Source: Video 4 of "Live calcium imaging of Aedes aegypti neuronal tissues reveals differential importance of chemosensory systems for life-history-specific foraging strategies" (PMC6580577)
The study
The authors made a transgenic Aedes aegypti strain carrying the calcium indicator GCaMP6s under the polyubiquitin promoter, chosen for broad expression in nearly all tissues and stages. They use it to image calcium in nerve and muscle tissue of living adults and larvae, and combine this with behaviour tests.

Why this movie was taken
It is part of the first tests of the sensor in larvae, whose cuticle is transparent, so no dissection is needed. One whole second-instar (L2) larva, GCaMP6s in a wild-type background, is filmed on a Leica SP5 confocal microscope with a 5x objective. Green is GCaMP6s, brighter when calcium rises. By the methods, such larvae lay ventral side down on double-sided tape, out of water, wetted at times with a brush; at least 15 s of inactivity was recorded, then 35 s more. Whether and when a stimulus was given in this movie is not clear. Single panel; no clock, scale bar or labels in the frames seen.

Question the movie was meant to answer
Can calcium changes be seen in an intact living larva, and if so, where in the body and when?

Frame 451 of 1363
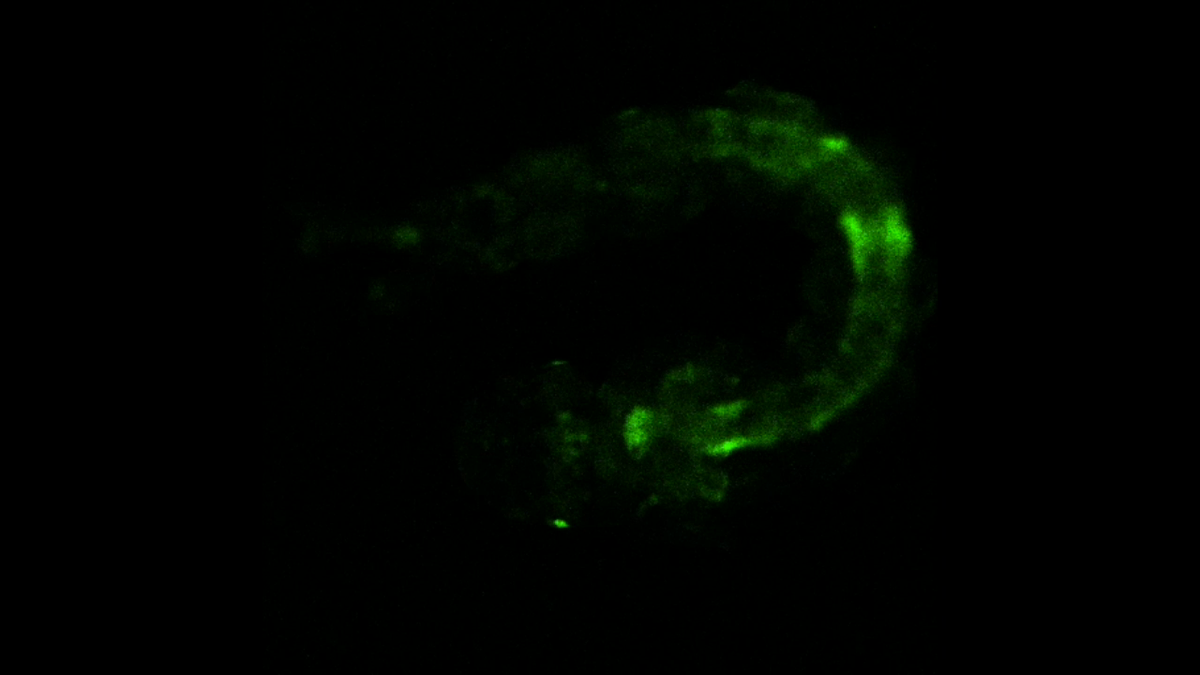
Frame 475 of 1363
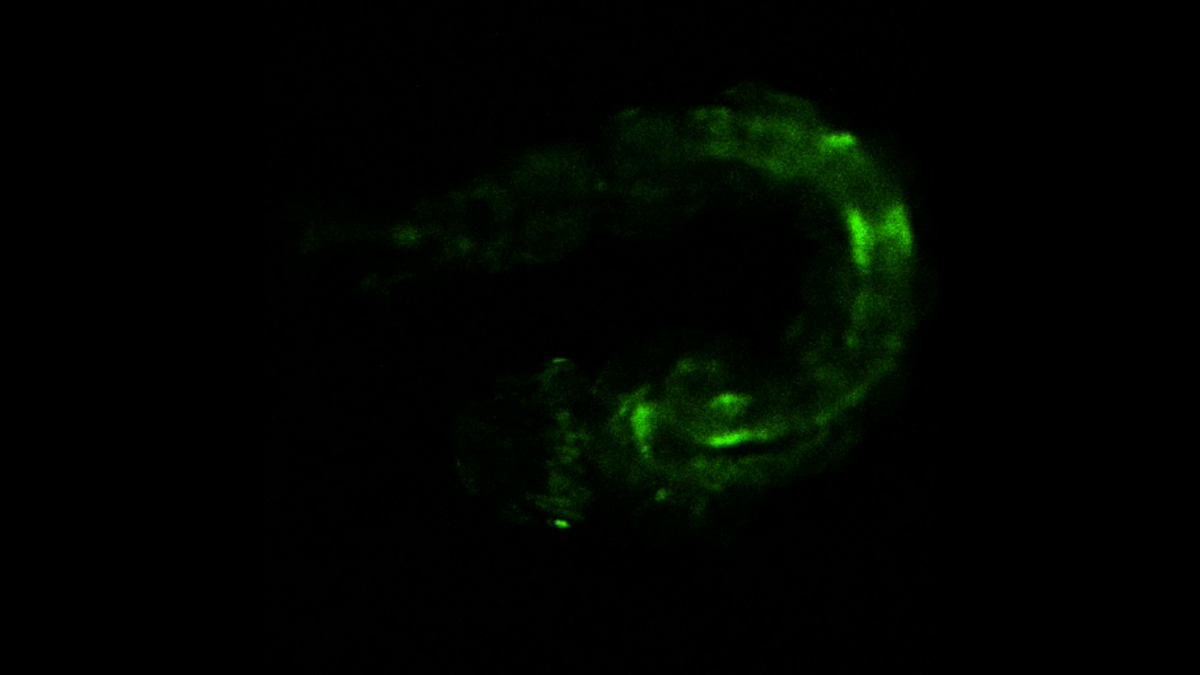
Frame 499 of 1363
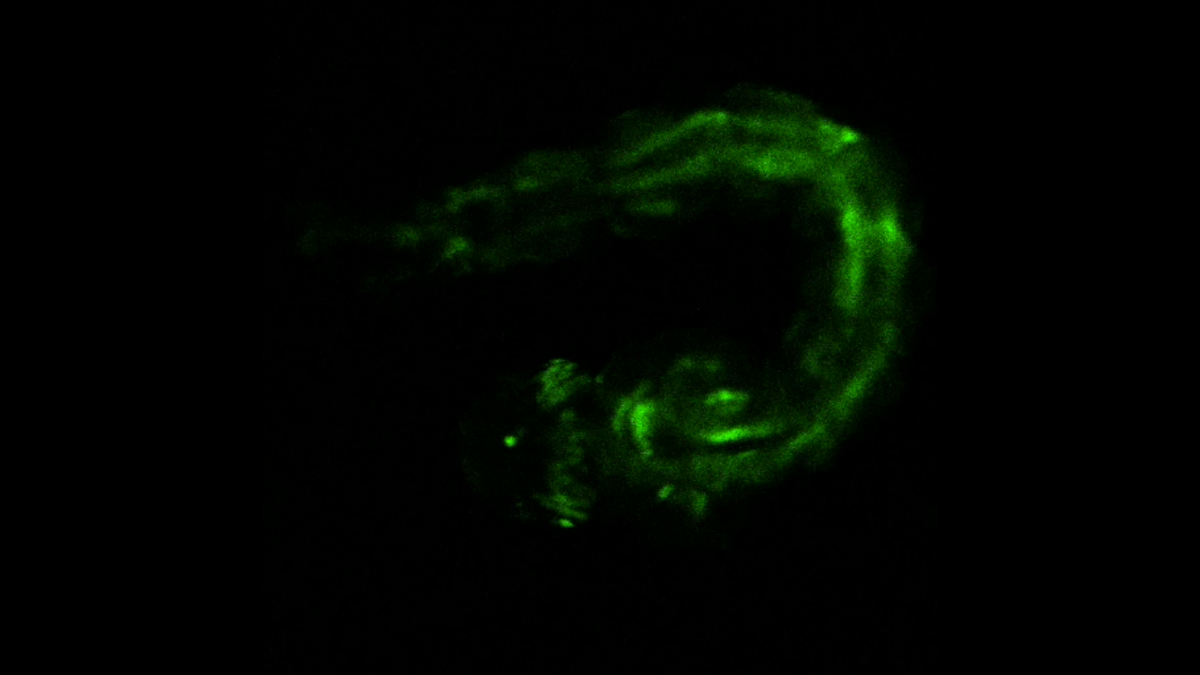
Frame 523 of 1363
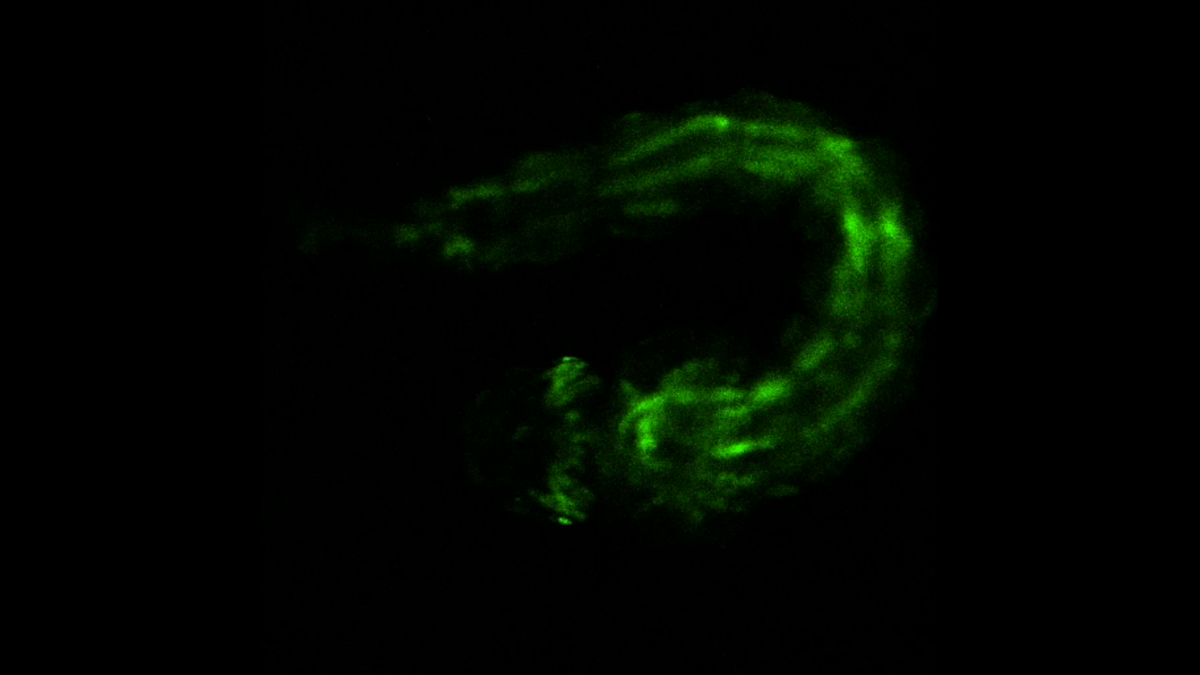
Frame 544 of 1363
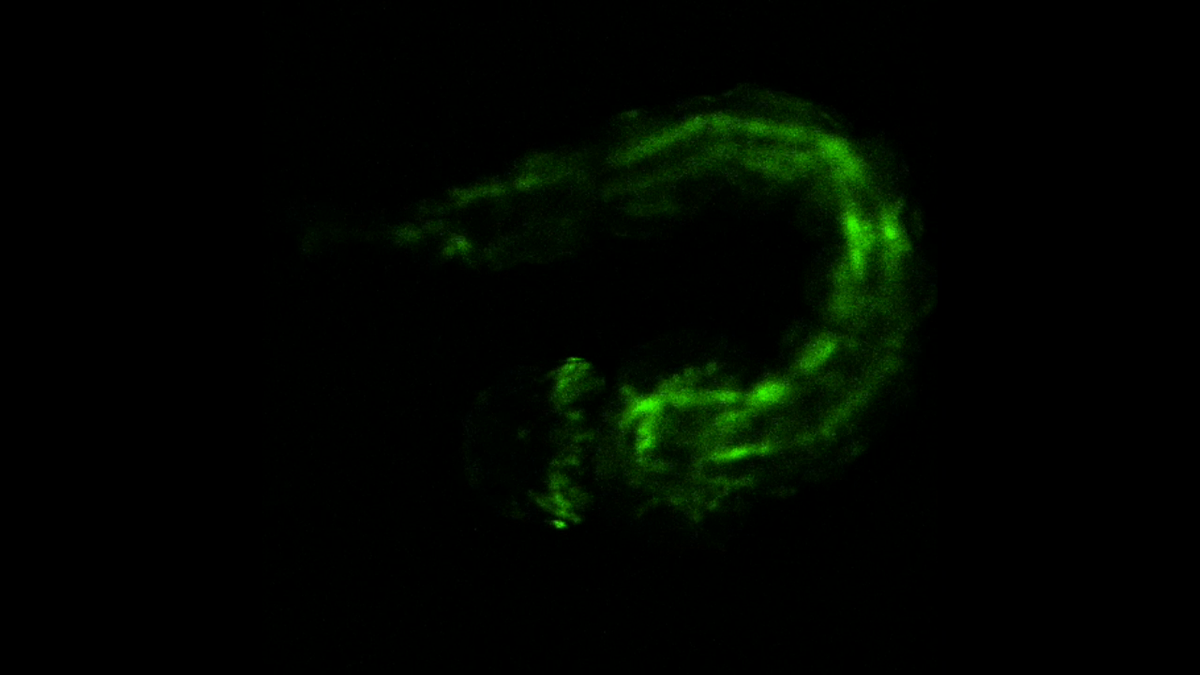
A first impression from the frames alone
The body-wide calcium episode starts on one side: outer head and thorax first, inner side one or two images later. Seen: at 475 the streaky fibres beside the outer lateral head spot and a band along the outer thoracic flank are bright, while the inner head bundle is weak and the inner thorax is still dim. The inner head bundle is strong at 499, and the inner thoracic chain appears only at 523. The notes describe the head-to-abdomen order but not a consistent side bias at onset. Inference: one-sided motor drive, such as an attempt to straighten the curve, a turn, or a response to a one-sided touch. A tilt that brings one side into focus first could give the same order.

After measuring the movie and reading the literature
Mosquito larva's thorax muscles light one side first
In the one event filmed in a taped-down mosquito larva, calcium signal rose in the outer side of the thorax one to two images before the inner side, but the abdomen showed no outer-first order, and a twist of the thorax into focus could produce the same order.

What decides this case cannot be tested here: there is one event, one larva, one plane, no red reference and no record of stimulus side. A twist of the thorax is as likely as one-sided muscle drive.

A second-instar mosquito larva lies curled and still, then becomes active. The first reader proposed that calcium rises first along the outer side of the curl in head and thorax, then along the inner side.

The movie holds 59 real images. The first change is on the midline of the head at frame 451, well above noise; muscle or brain, the movie cannot say.

In the thorax the reported order is there. The outer side is at 74% of its peak at 475 and at its peak at 499, when the inner side is at 21%; the inner side rises at 523. With the thorax's movement corrected, all 10 of 10 strips along it show the inner side late, by 1.4 to 2.0 images; without correction 8 of 10 do.

In the head the order is not secure. A confocal scans line by line, visible in Video 5, where an image changes only below row 340. If Video 4 scans likewise, the head bundles reach half height within 0.05 image, though a weak early outer lead remains. The thoracic lag is too long for this.

The abdomen speaks against a whole-body outer-first rule: of 8 strips along its upper arm none is outer-first by over half an image, six are nearly together and two are inner-first. In the mid-abdomen only the inner side rises. A general attempt to straighten the body is therefore not supported.

Movement clouds the cause. Midline bars in the thorax slide inward while the outer side is bright and outward when the inner side lights. My first idea was buckling by alternating contraction, but the thoracic margins register as still while the bars move 7-11 px. A roll fits that better, though both shift estimates could be biased by new bright fibres and window edges.

Video 5 shows that sides can differ without head movement: 2 of 5 left-right pairs are out of step, with opposite leading sides, and a later event lights the right thoracic muscle only. But 3 of 5 pairs rise together, and one late muscle rises little.

Both events begin at image 20, which suggests a timed stimulus (inferred).

All four main figures were viewed; none addresses side order. The Fig. S1 legend was read, but its picture could not be shown. Left-right asymmetry in anterior segments is known in Drosophila larvae, so this is at most a modest mosquito example.

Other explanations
1. Roll or focus change of the thorax (about 45%, on a level with the best reading; both may act together). FOR (seen): inner chain appears in the image in which the bars move back (523); bars move 7-11 px against margins that register as still (outline also does not follow). Caveat: new bright fibres can bias the bar shift and a fixed window edge can bias the margin shift toward zero. AGAINST: the lag persists after shift correction; the outer side stays above half peak when the shift reverses.
2. Scan order (about 10% as the whole cause; may explain the head half-rise order). Video 5 image 20 has no change above row 340 and change below, so the scan runs down the frame there; inferred for Video 4. Limit: about 0.16 image in the head, 0.12 in the thorax.
3. Drive to straighten the curve along the whole outer side: 0 of 8 upper-arm strips outer-first, vertical arm inner only. Not supported.
4. One-sided touch: untestable. Both movies' events begin at image 20, about 15 s if played at 30 frames per second (inferred), matching 15 s of inactivity in Methods; a timed stimulus is likely, its side unknown.

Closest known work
Nearest: PMC4637366 (opened at passages): isolated Drosophila larval nerve cord shows left-right asymmetric activity, strongest in thoracic and anterior abdominal segments, likened to turning. Same: side asymmetry in anterior segments. Differs: fly, isolated nervous system.
PMC3156121 (opened at passages): Drosophila head sweeps begin with asymmetric contraction of anterior segments. Differs: muscle GFP, not calcium.
PMC13615696 (opened at passages): muscle calcium in Drosophila rolling travels around the body, peaking at the inner curve of the C-bend, all segments together. It also shows how a rolling larva brings muscles into and out of view.
Left as new: one mosquito example, with thorax and abdomen differing in side order. Searches found no mosquito study of left-right muscle calcium order.

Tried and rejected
Outer-first rule for the whole body: 0 of 8 upper-arm strips. Head half-rise order: within 0.05 image after row correction. Scan order as cause of the thoracic lag: too small. Sideways drift across fixed regions: lag grows clearer after correction, 10 of 10 against 8 of 10 strips. Simple thoracic buckling, proposed in my first draft: weakened, since margins register as still. Failed registration in a check was rerun in a check. Video 5 right thorax outline at row 590 jumped between edges and was not used.

